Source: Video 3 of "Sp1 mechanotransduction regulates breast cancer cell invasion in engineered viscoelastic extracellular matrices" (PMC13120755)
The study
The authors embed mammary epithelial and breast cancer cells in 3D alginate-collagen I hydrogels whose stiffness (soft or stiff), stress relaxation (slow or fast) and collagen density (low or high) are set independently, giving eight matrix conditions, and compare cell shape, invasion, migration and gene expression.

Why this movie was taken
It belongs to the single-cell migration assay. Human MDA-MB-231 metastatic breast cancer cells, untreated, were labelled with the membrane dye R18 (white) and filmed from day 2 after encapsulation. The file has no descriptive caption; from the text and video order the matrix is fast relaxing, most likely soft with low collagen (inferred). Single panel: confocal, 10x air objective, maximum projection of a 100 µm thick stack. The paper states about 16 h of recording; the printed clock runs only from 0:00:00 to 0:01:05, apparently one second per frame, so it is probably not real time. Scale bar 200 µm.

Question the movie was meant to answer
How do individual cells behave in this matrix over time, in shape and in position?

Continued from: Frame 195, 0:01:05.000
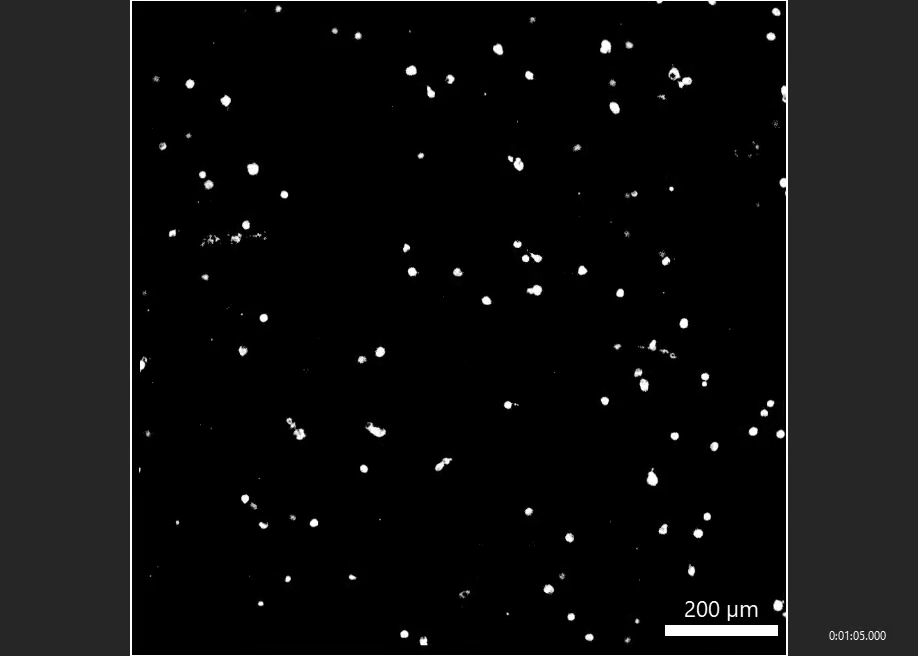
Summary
MDA-MB-231 cells sit in a gel where collagen offers grip and alginate confines them. Fast relaxation should let them push or pull space open, though no force is measured here. The printed clock is probably not real time; 16 h spread evenly gives about 15 min per second.

At 0:00 most cells are round, and a few carry processes. From 0:01 to 0:19 processes grow and collapse within a few frames; the pear-shaped cell's process falls from about 31 to 13 µm, regrows to 31 µm by 0:10 and is a stub by 0:19. Between 0:03 and 0:10 a cell left of centre appears to pass its body along a thread about 33 µm away, and by 0:50 it is back near its start, although depth drift could mimic this. In the intervals ending at 0:28 and 0:37 a few bodies shift 12–14 µm, probably by contractility or a yielding gel. A cell below the close pair left of centre pushes out a lobe from about 0:22, and by 0:46 its body has moved about 20 µm along it. It stalls by 0:55 and is a spindle by 1:04, its centre barely moving. At 1:05 most cells are still round and near their starting places. Brightening and fading in place, including cells that vanish early and return late, probably reflects a depth drift that partly reverses.

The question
Largely answered for this gel, within the projection. Individual cells change shape repeatedly but hardly change position. Among 89 bodies followed for most of the movie, after subtracting common drift, median net displacement is about 4 µm and 90% end within about 13 µm. Only two cells show a body excursion above 20 µm that inspection supports as possible movement: the one that steps and the one that seems to go and return. The other large values come from changing outlines or neighbours being confused. In the paper's Video 2, shown with similarly harsh contrast, the same tracking finds displacements up to about 100 µm, so long travel would have been detected here; Video 4 also shows clear travel. Comparing 0:00, 0:28 and 1:05 shows the stable positions; 0:00–0:19 shows reversible protrusion; 0:37–0:46 shows the clearest step, and 0:55–1:05 its stall. I saw no sustained migration. The projection hides vertical movement, depth drift breaks some tracks, and the near-black-and-white display loses faint thin processes. Without a confirmed time scale or known conditions for the other videos, the movie gives neither speeds nor the effect of stress relaxation.

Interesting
1. Protrusions recur on the same side. The pear-shaped lower-left cell pointed up and left at 0:00, lost its process by about 0:22, and has a lobe there again from about 0:34 to 1:05; a lower-right cell holds an upward stub for nearly the whole movie. Retained polarity or a guiding fibre could explain this. Sure of the pattern, unsure of the cause. Test: image collagen by reflectance with an actin reporter, then ablate the fibre.

2. One cell near the upper right keeps a dark round interior, roughly 5–8 µm across where its rim is closed, from 0:00 to 1:05. This could be a large vacuole, a nucleus excluding R18, or a cell-in-cell structure. Sure of the dark region, unsure of its identity. Test: higher-resolution stacks with nuclear, lysosomal and fluid-uptake markers.

3. Speckled material at upper left becomes a beaded strand of about 110 µm by 0:37 and persists to 1:05. It could be cell fragments, retraction fibres or deposited membrane, but a fainter dotted row right of centre runs the same way, so its alignment may be a scan artefact. Low confidence. Test: rotate the scan and add viability and apoptosis markers.

4. A lower-right cell pinches into two unequal lobes around 0:17 and rejoins by about 0:40. A cell squeezing through a narrow gap and back, a failed division, or two overlapping cells could explain it. Sure of the shape change, unsure of the cause. Test: a nuclear marker with z-stacks.

